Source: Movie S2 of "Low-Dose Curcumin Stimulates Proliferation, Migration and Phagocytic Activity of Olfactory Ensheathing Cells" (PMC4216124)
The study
The authors culture olfactory ensheathing cells (OECs), the glia of the olfactory system, from postnatal day 7 mice and test whether the plant compound curcumin affects their behaviour, including shape, movement, proliferation and handling of debris.

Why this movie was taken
It is the treated half of a pair; Movie S1 shows cells in control medium. Dissociated OECs from S100β-DsRed mice (red, DsRed throughout the cell) are filmed live at 37°C in medium with 0.5 µM curcumin. Axonal debris prepared from OMP-ZsGreen mice, whose olfactory neurons make ZsGreen, was added to the culture; it is green. The OECs carried no ZsGreen before the debris was added. Single panel; the printed clock is h:min and runs from 0:00 to 3:57. The methods give 3 min between images for confocal live imaging and 10 min for epifluorescence; which was used here is not stated. No scale bar in the movie.

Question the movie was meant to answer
How do OECs in curcumin medium behave over time, and what happens to the green axonal debris around them?

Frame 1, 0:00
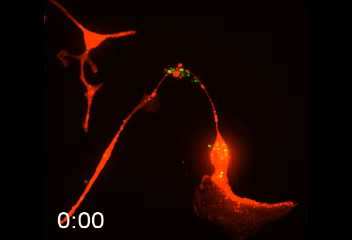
Olfactory ensheathing cells are the glia that wrap olfactory axons. Because olfactory neurons die and are replaced throughout life, these glia also clear axon remains: in other work they engulf necrotic debris and traffic it through endosomes to lysosomes (PMC7642263). They explore and migrate with actin-driven lamellipodia, thin sheets that ruffle and also help contact and capture particles. Here DsRed fills the glia and ZsGreen marks neuron-derived debris, so ZsGreen that comes to travel with a cell would report uptake. The test is how the cells move and handle debris in 0.5 µM curcumin.

The cells start in different states. One is strongly polarised, spreading a broad, thin lamellipodium from one end of its thick body while a fine, beaded process extends from the other. ZsGreen puncta already overlap its body, so it has probably engulfed debris before filming began, though particles lying on its surface would look similar in a single view. Its process arcs to a debris cluster mixed with DsRed-positive blobs, perhaps shed glial fragments. On the other side a long spindle-shaped strand with a small faint sheet continues from it. DsRed runs on through the cluster, so the spindle may be the thick far part of the same process rather than a second cell meeting its tip. The branched cells nearby have slender processes and little lamellipodium. A few particles remain apart from the cells. Movement and new uptake cannot yet be judged.

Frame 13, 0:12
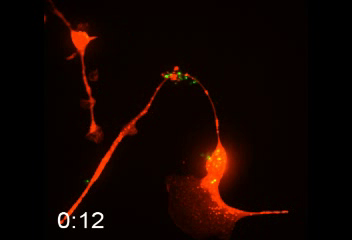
The glia are actively remodelling through actin-driven protrusion and retraction. The polarised cell pushes its lamellipodium toward the spindle while the opposite side of the sheet withdraws, leaving a thin process, so it is turning its leading edge. A ruffle folds back at 0:03. A DsRed-free void follows at 0:06, lies smaller beside the body at 0:09 and is gone by 0:12, probably a macropinosome (a gulp of fluid).

Most ZsGreen puncta over the body move with it, as expected of earlier uptake. However, a few near one side shift to its very margin by 0:12, beside a particle that stays just outside and dims. Overlap with the body is therefore not proof of engulfment, and that outer particle has not been taken up.

The spindle's small sheet travels away from the debris cluster along the strand, resembling the lamellipodial waves known in OECs. The "branched cells" now look like one: the lower swelling flattens into a process, side branches retract, and a fan opens at its end. Without the control, none of this can be credited to curcumin.

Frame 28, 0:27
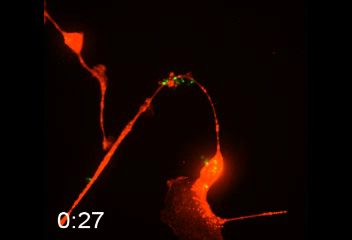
The polarised cell is now migrating: its body slides into the base of the lamellipodium and the outer margin creeps forward. The opposite process stretches because its tip stays put while its base moves away, so adhesion there probably outlasts the forward pull. By 0:27 a ruffle has risen along the sheet's edge.

ZsGreen puncta over the body travel with it, again favouring earlier uptake. The particle at the body's edge is still there and its faint neighbour barely moves, so I see no new engulfment.

The branched cell raises a lateral lamellipodium that moves toward its body, peaking around 0:21 before collapsing into a swelling. The process bends toward this sheet, suggesting traction. Its distal tip reaches the spindle, apparently making contact.

The spindle's small sheet reverses and heads for the debris cluster, so these waves can run both ways. The strand straightens as the cluster shifts toward it, consistent with tension on attached debris. A tiny sheet also appears on the other side of the cluster, on the polarised cell's fine process.

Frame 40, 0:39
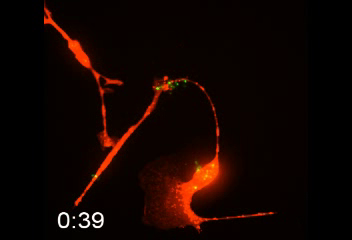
The polarised cell keeps turning its leading edge toward the spindle. Its lamellipodium ruffles at 0:30, forms rings around DsRed-free voids at 0:33, probably closing macropinocytic cups, then spreads by 0:39 into a thin sheet as the opposite margin withdraws. The trailing process still lengthens, but its tip finally slips toward the body between 0:36 and 0:39, so adhesion there is giving way.

The spindle's wave reaches the debris cluster and merges into a thicker stretch beside it while the spindle's far end retracts steadily. The spindle is shortening toward the cluster, and the cluster is drawn slightly toward it, as traction through attached debris would do.

A ZsGreen particle beside the spindle now overlaps it, and the pair at the polarised cell's edge moves with that body. This suggests attachment, not proven engulfment.

The branched cell's swelling becomes a side branch. Its rounded body then elongates and slides along the process, resembling translocation of the cell body.

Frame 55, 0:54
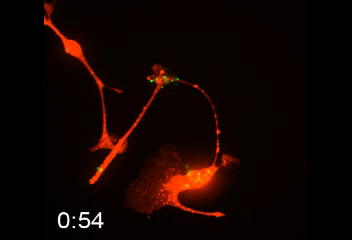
The polarised cell now couples advance at the front with retraction at the rear. Its lamellipodium keeps spreading toward the spindle as the body follows, and the trailing process, whose tip was only slipping before, shortens sharply and thickens, as expected once its adhesions release and its contents are drawn in. In cultured OECs, active myosin II is concentrated in the leading front, and blocking it at the rear makes the trailing process retract (PMC5498622), so adhesion release may matter more here than contraction of the process itself. From 0:48 a second small lamellipodium grows at the opposite end of the body, beside the fine process, so protrusion is not confined to one front.

The spindle's far end retracts further and becomes blunt. As its wave arrives, a thin fan opens around and beyond the debris cluster from 0:42. A wave crossing the cluster fits one continuous process better than two cells meeting there.

The branched cell's terminal fan widens until DsRed-positive sheet lies on both sides of the spindle, suggesting it crosses it. Its side branches collapse and a finer one regrows. Its body rounds and shifts back, so the earlier slide was not sustained translocation.

ZsGreen particles at the margins of the body and spindle move with them but remain partly outside: carried, with engulfment still unproven.

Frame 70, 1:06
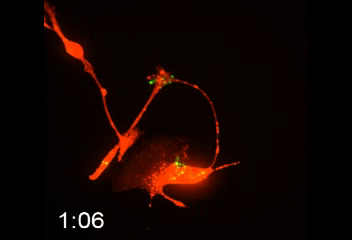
The polarised cell continues its coupled advance: its sheet reaches toward the spindle, its body follows, and its trailing process shortens at a steady pace. That steadiness suggests the final two clock labels are swapped rather than the cell reversing. The sheet's lower margin withdraws around a fine retraction fibre, probably held by residual adhesion. The second lamellipodium collapses into a thin beaded process, so protrusion again favours one front.

The branched cell's fan sweeps along the spindle toward the debris cluster. At 1:03 it spreads close to the advancing lamellipodium, then contracts; contact-triggered retraction is possible, but that lamellipodium keeps advancing and OEC waves also collapse unprompted. New small sheets flicker along the branched cell's process.

ZsGreen particles at the polarised cell's edge brighten abruptly at 0:57, probably by entering focus, then move with the body, one overlapping it more. The spindle's particle now lies within its outline, strengthening the case for uptake without excluding surface attachment.

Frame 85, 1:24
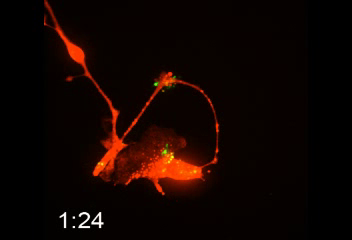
The polarised cell's front has stalled while its body keeps advancing. Its lamellipodium stops gaining ground beside the spindle and spreads along its upper margin toward the debris cluster instead, as the trailing process and the small rear process shorten. The fine process becomes kinked near the departing body, probably where a local adhesion still holds it.

The branched cell's fan shrinks on the cluster side, then its other branch lengthens along the spindle and by 1:24 opens into sheets on both sides. These now meet or nearly meet the lamellipodium. Contact may help hold it back, but the stall began before they spread. A swelling travels down the branched cell's process, briefly forming a sheet as the process bends, consistent with another wave under tension. A small stalked sheet grows from the same process.

Several ZsGreen puncta that overlapped the body collect at its front margin, joining the edge particles over the base of the lamellipodium. Puncta near the rear stay with the body. Vesicles moving into the front or particles sliding on the surface could both produce this, so not all the puncta over the body can be called engulfed.

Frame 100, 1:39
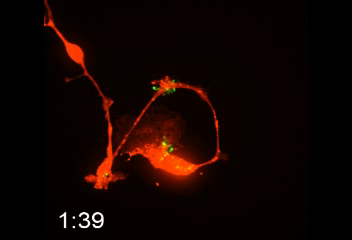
The polarised cell is turning its front toward the debris cluster. The sheet's edge facing the spindle's blunt end withdraws, while its upper part spreads until faint DsRed lies on both sides of the spindle. So that strand is not a firm barrier, and the stall looks more like reorientation. DsRed-free voids pass through the sheet, probably macropinosomes. The trailing process thins and breaks around 1:30–1:33, leaving a fragment behind; residual adhesion probably outlasted the pull. Small sheets arise at the fine process's kink and along its arc.

The branched cell's twig on the spindle retracts by 1:36, while its main branch closes against the blunt end. The two swing away together, probably adhering, and sheets fan out around them by 1:39.

The spindle's ZsGreen now borders a DsRed-free void. This could be a phagosome, but also the closing gap between branch and spindle. Beside the polarised cell's body, puncta from the margin chain now lie outside the thick body outline, over the thin sheet. Particles on the surface, or vesicles carried into the front, would both look like this, so engulfment remains unproven.

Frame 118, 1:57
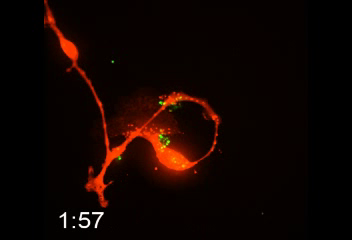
The polarised cell holds its new heading: its lamellipodium spreads toward the debris cluster on both sides of the spindle, while thicker cytoplasm follows until, by 1:51, it crosses or touches that strand. Small DsRed-bright blobs gather at the sheet's base, perhaps ruffles or vesicles. The ZsGreen particles there pack into a compact group beside the body by 1:48. Retrograde actin flow could sweep surface particles there, but phagosomes carried inward would look the same.

The spindle's blunt end pulls back toward the debris cluster from 1:51, leaving the branched cell's forked, void-bearing tip behind, so their adhesion was temporary. Its ZsGreen travels with it and by 1:57 protrudes beyond the DsRed outline, which weakens my earlier case for uptake and favours surface attachment.

The branched cell's swelling travels toward its body and flattens as the bend relaxes. The fine process loses its kink by 1:48, probably by releasing an adhesion, and a small sheet then grows further along its arc.

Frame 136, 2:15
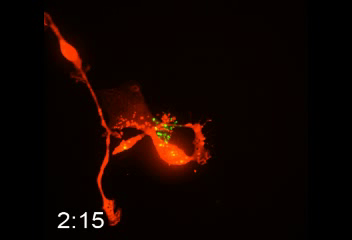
The polarised cell now draws in its surroundings instead of advancing: its body barely shifts, while the debris cluster is pulled to the base of its lamellipodium and joins the ZsGreen group there by 2:15. Shortening of the spindle and fine process, between which the cluster lies, probably supplies the pull. A thick sheet travels along the arc to the body, leaving only a thread to the cluster, so this looks like a lamellipodial wave with retraction behind it. Gathering debris is not yet engulfing it.

The lamellipodium did not keep its heading: its side facing the cluster withdraws by 2:03, and it spreads toward the branched cell's process, meeting it around 2:12.

The spindle's far end detaches from the branched cell by 2:00, and the freed lobe stays tethered at the polarised cell's neck. Its ZsGreen spot returns to lie within its outline from 2:03 along a smooth path, so it is probably the same particle. Having been seen both at the edge and inside, its position cannot decide between surface attachment and uptake.

The branched cell's forked tip collapses, then extends away and reopens as a void-bearing sheet.

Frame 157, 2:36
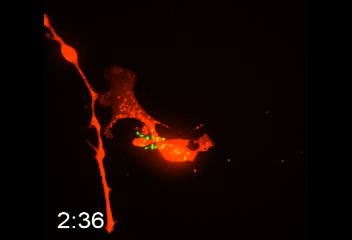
Much of the debris cluster leaves the polarised cell's body side and slips across its narrow neck to the spindle lobe, mostly between 2:24 and 2:30. The lobe shortens toward the neck over the same period, so contraction along the strand that carries the debris probably pulls the two together. This mobility suggests that the particles that moved were on the surface or tethered, not engulfed. Not all leave: a few stay over the front of the body, next to the ZsGreen puncta already there, which also remain. These are either firmly attached or taken up. The lobe's own spot can no longer be told from the arriving debris.

The lamellipodium narrows, releases the branched cell's process by 2:36 and extends toward that cell's body. Its DsRed-bright blobs spread forward from the base, favouring vesicles carried by advancing cytoplasm over ruffles. The arced process folds onto the body, enclosing a gap, while fine strands remain near its old path.

The branched cell's process straightens as its terminal sheet collapses. Small side sheets form, one apparently touching the lamellipodium.

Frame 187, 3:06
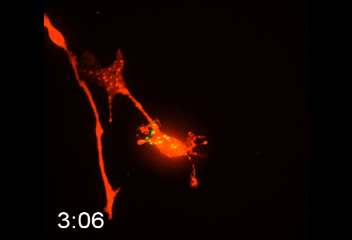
The polarised cell's front and body have uncoupled. Its lamellipodium keeps exploring toward the branched cell's upper process while the neck stretches into a slender process and the body hardly follows, becoming more compact. Adhesion and contraction at opposite ends would produce this. DsRed-bright vesicles fill the narrowing sheet, and from 2:48 a side protrusion extends toward the branched cell, with vesicles entering and a fan opening by 3:06. Small stalked sheets also grow at the rear, where the enclosed gap opens.

The spindle's lobe collapses by 2:45 to a knob beside the body. It has never shown a rounded cell body and is now drawn in, so it was most likely the far part of this cell's own long process; a small separate cell or shed fragment is still possible. Fewer ZsGreen particles lie outside the body and several more overlap its front, compatible with uptake, but cell compaction could create the same overlap.

The branched cell's body now translocates steadily away from its distal tip. A side ruffle travels the opposite way, briefly nearing the polarised cell's retraction fibre before flattening by 3:00.

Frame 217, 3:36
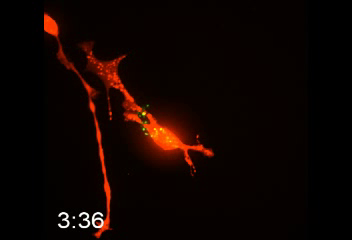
The polarised cell is recoupling front and body. Its body resumes a slow advance and becomes spindle-shaped while the neck shortens and thickens with DsRed-bright vesicles. The lamellipodium's middle margin draws in around 3:21, leaving two arms that narrow by 3:36, so protrusion is splitting rather than spreading. At the rear, several flickering stalked sheets give way to one thick, blunt process as a beaded neighbour withers and the lower one retracts.

ZsGreen particles beside the neck move forward faster than the body, along with DsRed-positive side lobes that swell against the neck by 3:30. More particles again lie outside the DsRed outline, so part of the overlap I noted at 3:06 was compaction, not uptake. A bright pair and other puncta nevertheless stay over the front of the body as it lengthens. Some of them came over it with the gathered debris around 2:36, so these are the best candidates for new uptake, though firm attachment to the surface would look the same.

The branched cell's body keeps translocating only until about 3:21, then stops, while its distal tip extends the opposite way and reopens a sheet. The process between them thins, then bends as new side sheets form.

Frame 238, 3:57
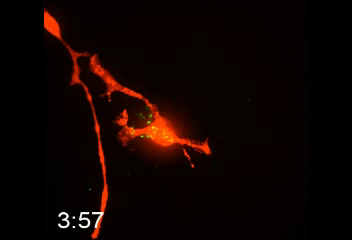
The polarised cell is losing its old front while a new one ruffles beside the debris. Both arms of its lamellipodium collapse, leaving a narrow band packed with DsRed-bright vesicles that draws back as the neck thins and bows. The retraction fibre shortens by 3:54, probably as its adhesion releases. The body slows until it barely shifts, so the recoupling I noted at 3:36 was brief.

The side lobes curl around ZsGreen particles at 3:42–3:48 like a phagocytic cup, but the gap then widens and the lobe becomes a stalked, ruffling process from the body, possibly rebuilt from the retracted spindle. Particles remain in the gap and along both arms, so this was gathering or attempted capture, not completed uptake. Puncta over the body persist, including those that joined its front earlier. They remain the best evidence for internalised debris.

The branched cell's body stays where it stopped. Its side sheet extends a thin process almost to the polarised cell's front by 3:57, probably renewing contact. Whether curcumin shapes any of this requires the control.

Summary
Olfactory ensheathing cells (OECs) explore with actin-driven lamellipodia, and traction and retraction move their bodies, processes and attached debris. The polarised cell turned its leading edge toward the spindle by 0:39. It advanced as its trailing process shortened from about 0:42 and broke around 1:30–1:33, then spread across the spindle by 1:39. Between 2:00 and 2:15 the debris cluster was drawn to the base of its lamellipodium, and by 2:36 most of the particles had slipped across its neck while a few stayed over its body. The front narrowed from 2:36 as DsRed-bright vesicles filled it, and had collapsed to a band by 3:57, while a new ruffling process formed beside the debris. The spindle, probably the far part of this cell's own long process, shortened from about 0:36 and was drawn into the cell by about 2:45. The branched cell sent waves of small sheets along its process, and its body translocated away from its distal tip from about 2:39 to 3:21. ZsGreen puncta overlapped the polarised cell's body throughout, although some shifted out of its outline by 1:39; other particles were carried at its surface.

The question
The movie answers partly. In 0.5 µM curcumin medium, the OECs stay motile for four hours. The polarised cell repeatedly changes its front and ends with far less lamellipodium (0:39, 1:39 and 3:57). Debris is contacted, carried and gathered: the cluster lies far from its body at 1:39 and beside it by 2:36. Puncta that keep pace with the body are probably internalised, but many were there at the start. A few that joined the front of the body around 2:36 stay over it to 3:57, so new uptake is possible but not proven. Many particles still lie outside at 3:57 and the cup-like curl at 3:42–3:48 reopened. Degradation cannot be judged.

The single cell in the control, Movie S1, also carries puncta from the start and shifts its front repeatedly. It carries a large particle from the margin of its lamellipodium (0:21) to its body (about 0:48), and it keeps a broad sheet at the end. So front turning and debris capture do not need curcumin, and the collapse of the front here cannot be credited to it from one cell each. A later review credits curcumin with increasing OEC phagocytosis (PMC8060502), but this movie alone cannot show that.

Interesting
1. The spindle and the fine process form one DsRed-continuous strand. A lamellipodial wave crosses the debris cluster on it (0:42), and its far end is drawn into the polarised cell (2:45). It is therefore most likely one long process that retracts with debris attached, rather than a second cell. My confidence is moderate. Nuclear and membrane dyes, with sparse two-colour mixing of OECs, would tell these apart.

2. DsRed-bright vesicles fill the lamellipodium as it narrows (2:36–3:57), after DsRed-free voids passed through it (1:39). DsRed collecting in lysosomes or autophagic bodies could explain the vesicles, since it aggregates and induces autophagy in other mouse tissue (PMC5342341), and macropinocytosis the voids. I am confident of the vesicles' presence, but not of their identity. LysoTracker and fluorescent dextran would test both.

3. Debris moves as the strand carrying it shortens (2:00–2:36), so OECs may concentrate particles by retracting processes before engulfing them. I am moderately confident, since surface actin flow could contribute. Cutting the strand by laser or inhibiting myosin II would test this, with a pH-sensitive debris label reporting subsequent delivery to acidic phagosomes.

